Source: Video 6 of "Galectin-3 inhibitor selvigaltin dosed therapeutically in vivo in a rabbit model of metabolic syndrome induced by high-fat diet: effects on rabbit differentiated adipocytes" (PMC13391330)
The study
Male rabbits received regular diet plus vehicle, high-fat diet plus vehicle, or high-fat diet plus oral selvigaltin (0.3, 1.0 or 5.0 mg/kg) for the last four of 12 weeks. Preadipocytes from their visceral fat were differentiated into adipocytes in culture and imaged live.

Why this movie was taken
It appears to be one of the oxidative-stress timelapses, judged from its 13 frames and staining; which diet or treatment group it shows is not known. Cells were loaded with dihydroethidium (DHE, 10 µM, 30 min), which once oxidised binds nuclear DNA and fluoresces; nuclear intensity is used as an indirect index of superoxide. Single field, 63x oil objective, one frame every 15 s for 180 s. Shown in a grey, red, yellow and white colour scale, apparently with brighter signal towards white; the paper does not explain it. No clock or scale bar.

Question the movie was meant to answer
Does the nuclear DHE signal in these cells change over three minutes, and if so how?

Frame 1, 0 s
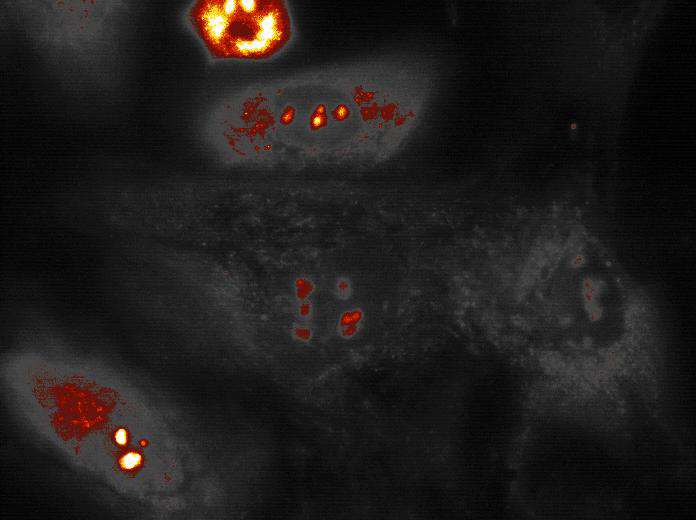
These rabbit visceral-fat adipocytes, differentiated in culture, make superoxide mainly as electrons leak from the mitochondrial respiratory chain and through NADPH oxidases, while superoxide dismutases remove it. DHE enters cells and is oxidised, by superoxide to 2-hydroxyethidium and by other oxidants to ethidium; both products bind nucleic acids and fluoresce, so signal integrates past oxidation rather than giving an instantaneous superoxide level. The three-minute series asks whether this product keeps building up in nuclei.

At the start, the cells already hold oxidised dye, in very unequal amounts. In the elongated cell with a clear oval nucleus, the dye is concentrated in a few compact bodies, probably nucleoli, where dense ribosomal RNA would also bind it, while the surrounding nucleoplasm stays dim. Patchy cytoplasmic signal flanks that nucleus, perhaps from mitochondria or RNA-rich ER. The cell at lower left has similar but brighter nuclear bodies, whereas the broad, flat central cell has weaker ones and the cell to its right barely registers. A compact, angular cell at the upper edge is intensely labelled around a darker core, possibly because it is stressed or dying, though thickness or dye loading could contribute. One frame cannot reveal the oxidation rate.

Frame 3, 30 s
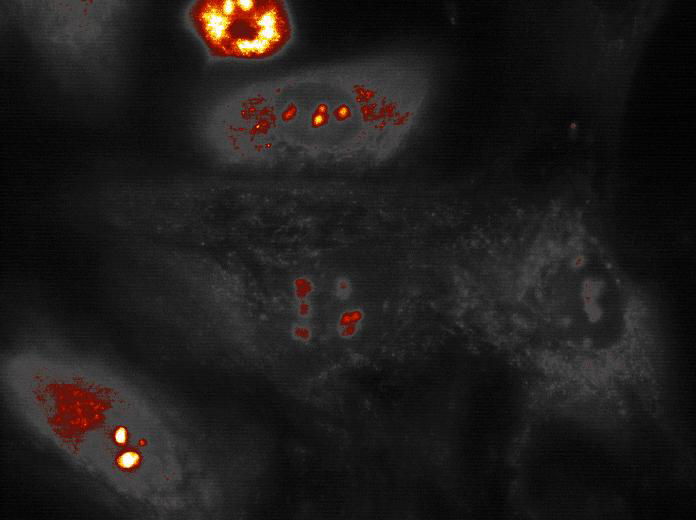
Over these 30 seconds, the cells show no net build-up of oxidised DHE in their nuclei. The probable nucleoli keep their number and arrangement, and the ranking between cells holds: brightest in the lower-left cell, intermediate in the elongated cell, weaker in the broad central cell and barely labelled in its right-hand neighbour. If anything, the bodies dim. The elongated cell's outer body on the left and the lower-left cell's small third body, neither of them saturated, each lose about a fifth of their displayed brightness, and most others lose only a few per cent. Uneven loss like this suggests focus more than bleaching. Any new oxidation is therefore too slow to stand out against the product already bound, which does not mean superoxide production has stopped. The lower-left cell's two largest bodies are at the top of the display range and could hide a rise.

The cytoplasm is less static. Patches beside the elongated cell's nucleus break into finer clusters and change outline, while its nuclear bodies barely shift. Dye-bearing organelles, possibly mitochondria, are probably moving through the focal plane, although signal hovering near a colour step would exaggerate this. The compact, intensely labelled cell keeps its shape and dark core, with no visible progression towards death.

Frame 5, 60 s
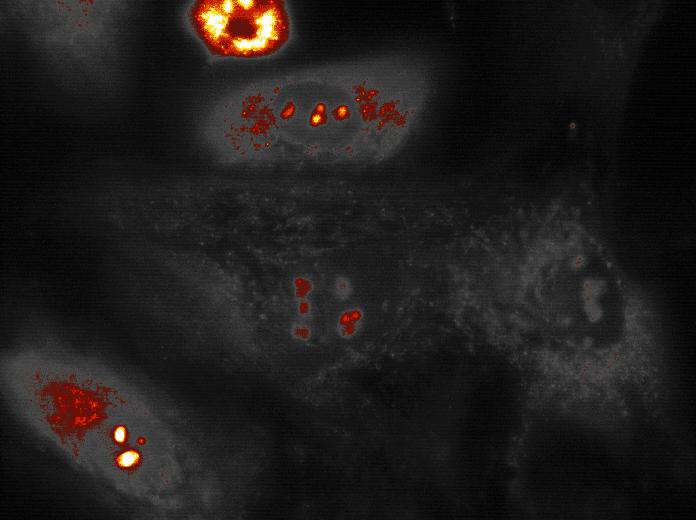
The cells' nuclear pool of oxidised DHE remains essentially steady through the first minute. The elongated cell's probable nucleoli only flicker between frames, with no sustained rise or continuation of the slight dimming noted earlier. The central cell's bodies hold near their previous level, and the right-hand neighbour's remain barely labelled. Any new oxidation, dye binding and bleaching therefore nearly balance, or are all too slow to resolve here; the lower-left cell's brightest bodies remain uninformative if saturated.

Cytoplasmic dye keeps rearranging. In the elongated cell, the clusters on both sides of the nucleus change outline, while in the lower-left cell the patch beside the nucleus breaks up at its margins and gains a few brighter spots. Moving mitochondria or other membranes could do this without more superoxide, as could slight focus change. The compact cell's brightest areas look marginally more continuous around its dark core, but its shape is unchanged, so this is not evidence of advancing death.

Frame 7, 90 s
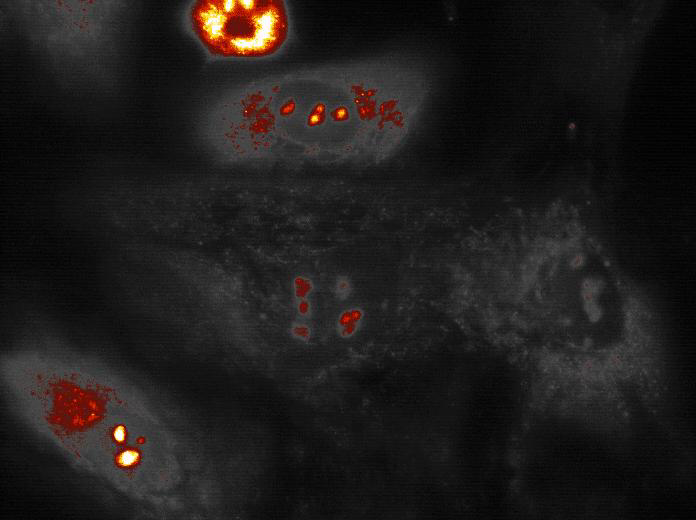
The adipocytes still show no sustained nuclear gain of oxidised DHE at the halfway point. The elongated cell's probable nucleoli keep their brightness, and the unequal labelling between cells persists. One of the central cell's weaker bodies fades slightly while its neighbours hold, so this is more likely local focus or signal near a colour step than nuclear dye loss. The flat signal limits net product accumulation, not superoxide production itself: oxidation may be slow, little unoxidised probe may remain, or bleaching may offset new product.

The elongated cell's nucleus is turning. Its row of nucleoli swings by about 6° in this half minute and the outer body's own long axis turns with it, while the central cell's bodies keep their orientation, so the stage has not simply rotated. The cytoskeleton is probably turning or tilting this nucleus. The cytoplasm beside it keeps remodelling: the dye-rich material on one side separates more clearly into two clusters, while the opposite patch becomes denser close to the nucleus, consistent with moving organelles, perhaps mitochondria. The lower-left cell's perinuclear patch looks slightly more compact. The compact cell shows no clear progression.

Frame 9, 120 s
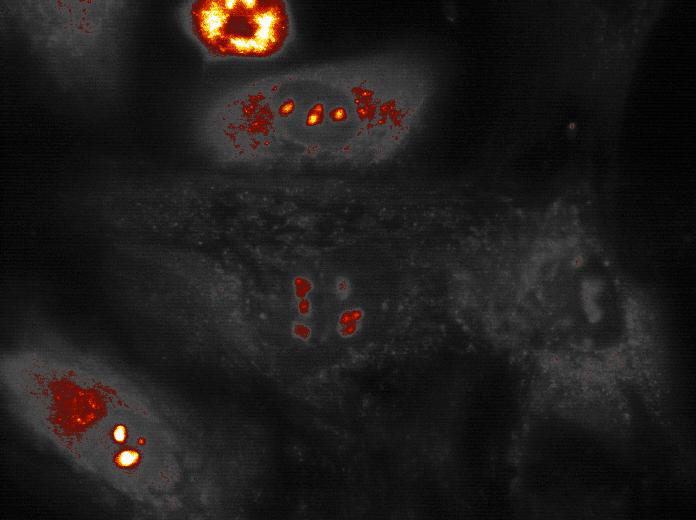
Nuclear bodies in three cells brighten together for the first time. The elongated cell's outer nucleolus gains more than a third of its displayed brightness, most of the central cell's bodies gain between a few per cent and about a quarter, and the lower-left cell's small third body also brightens. The elongated cell's other bodies rise only slightly, and the right-hand neighbour's main body dims. A superoxide burst could raise several nuclei, but the total light over the elongated and central nuclei changes by only 2 to 3%, while fine detail around the central nucleus sharpens. The dye already bound is therefore probably coming into better focus, as the focal plane shifts unevenly across the field, rather than accumulating.

The elongated cell's row of nucleoli turns only slightly further. The two lobes of its central nucleolus look less separated, as a tilting nucleus or a changed focal plane would produce. Its labelled cytoplasmic area grows on both sides of the nucleus and spreads outward, consistent with organelles moving or coming into focus. The lower-left cell's perinuclear patch is little changed. The compact cell keeps its outline, and its dark core looks slightly larger, too little to show advancing death.

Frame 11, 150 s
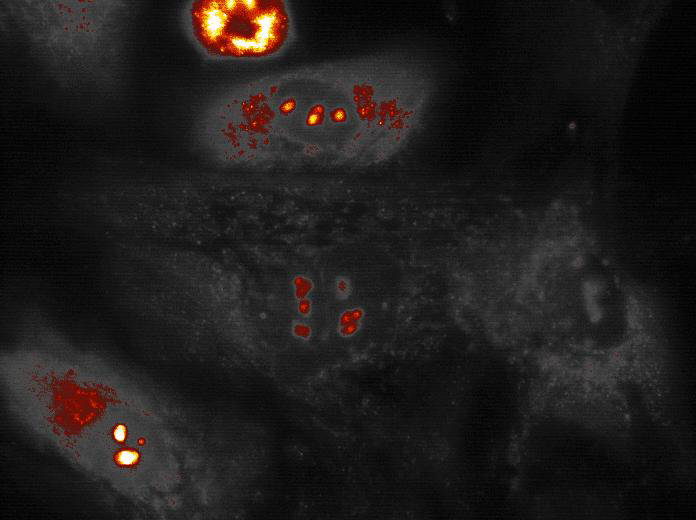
The central cell's nuclear bodies continue to brighten: all five gain, and most now stand above their starting level. The elongated cell's outer nucleolus climbs further too, by about a tenth, while its other two gain only slightly. The light over each whole nucleus stays flat, and the membranes and granules around the central nucleus grow crisper. Over the same interval the right-hand neighbour loses fine texture and its nuclear bodies dim. One cell sharpening while the next blurs points to the focal plane crossing them differently, so this is probably better-focused dye rather than fresh superoxide product, though a small true gain cannot be excluded.

The elongated cell's row of nucleoli turns about 3° more, continuing the slow rotation of its nucleus. Its cytoplasmic dye stays mobile: on one side the labelled area grows, with small clusters lying away from the main patch, while the opposite pair of clusters persists with altered edges. In the lower-left cell, the perinuclear patch loses some brighter spots and its small nuclear body gains about a tenth. Organelles moving relative to the focal plane explain this more simply than transfer of dye to DNA. The compact cell does not visibly progress.

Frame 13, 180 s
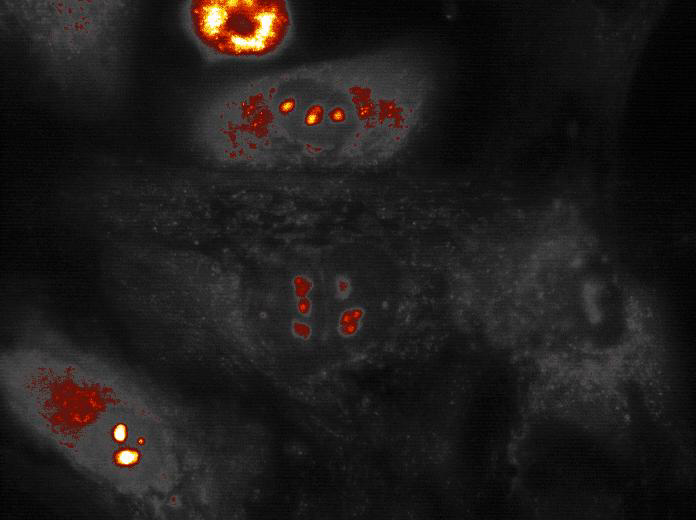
The adipocytes finish the three minutes without a rise in nuclear oxidised DHE shared by every cell. The elongated cell's outer nucleolus ends brighter than at any earlier sampled time, roughly half above its starting level, while its other two finish near where they began. The central cell's bodies end at or slightly above their 150 s level and above their start. The right-hand neighbour's bodies end dimmer and its cytoplasm blurred. Because total light over the elongated and central nuclei has not risen, focus and nuclear tilt probably account for most of these gains and losses, and most product was already bound when imaging began. Slow oxidation, depleted probe or production offset by bleaching would all fit. The lower-left cell's small unsaturated body finishes at its starting brightness. The lasting differences between cells probably reflect earlier oxidation, loading or thickness.

Cytoplasmic dye still rearranges. In the elongated cell, the outer of the paired clusters becomes denser, and scattered signal beneath the nucleus gathers into a short arc along its border, probably perinuclear mitochondria or ER shifting through focus. The lower-left cell's patch changes only at its margins. The compact cell keeps its outline, but its dark core is larger than at the start and its brightest areas have shrunk slightly; drift partly out of the field contributes, and this is no clear sign of death.

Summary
Mitochondria and NADPH oxidases make superoxide, which oxidises DHE to products that bind DNA and double-stranded RNA and then fluoresce far more strongly (PMC6278870). The signal therefore records accumulated oxidation, loading and binding, not instantaneous superoxide. At 0 s, these cultured adipocytes already held product, mostly in compact nuclear bodies, probably nucleoli, and to very different extents between cells. Many bodies dimmed slightly up to about 90 s. After that the elongated cell's outer body climbed to roughly half above its starting brightness, the central cell's bodies brightened together past their start, and the lower-left cell's small unsaturated body returned to its start. The right-hand neighbour's bodies dimmed but remained visible. Total light over the elongated and central nuclei stayed within about 5% of its starting level, while the central cell sharpened and its neighbour blurred, so uneven focus probably explains most of these changes. Perinuclear cytoplasmic signal regrouped throughout, consistent with moving organelles.

Viewed together, the frames show that the elongated cell's row of nuclear bodies turns progressively, so its nucleus rotates, perhaps with some tilt. The compact cell keeps its outline while its dark core widens, mostly by 120 s, without clear evidence of death.

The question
Nuclear DHE signal shows no consistent net gain over three minutes. Comparing 0, 90 and 180 s shows this best: individual bodies dip and then brighten in the elongated and central cells, but the light over each of these nuclei as a whole does not rise, and the right-hand neighbour's signal falls. The movie answers the question partly. It argues against a large, shared rise in the unsaturated nuclei; another field of the same study (Video 8) shows labelled cytoplasm spreading over three minutes, so changes of that size are visible in this display. The stepped colour scale, few cells, focus drift and saturation of the lower-left cell's two largest bodies prevent measurement of small changes. Steady signal does not establish low superoxide production, and with the group unknown, nothing follows about diet or selvigaltin.

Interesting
Oxidised dye concentrates in discrete nuclear bodies, while nucleoplasm stays dim. These are probably nucleoli binding dye through RNA, so whole-nucleus intensity might partly reflect nucleolar size. The same pattern appears in two other fields of the study, so I am confident of it, less of the identity. Fibrillarin staining and RNase treatment of fixed cells would test it; HPLC would separate superoxide-specific product from ethidium.

The elongated cell's row of nuclear bodies turns by about 15° between 0 and 180 s, fastest between 60 and 90 s, against 1 to 2° in the central cell and about 5° in the lower-left cell. The two outer bodies also come about 5% closer together, so some tilt may accompany the rotation. Nuclear rotation in other cells involves microtubules and dynein. I am fairly confident of the turning, not of its cause. A DNA dye, z-stacks and microtubule or dynein inhibition would test it.

The central cell's nuclear bodies form two facing groups, each in its own dim area, with a faint line between them clearest at 150 and 180 s as this cell sharpens. This probably means two nuclei pressed together, as after division without cell separation; a cell in another field (Video 7) clearly has two adjacent nuclei. One folded nucleus remains possible, and my confidence is moderate. Lamin and DNA staining in three dimensions would decide.

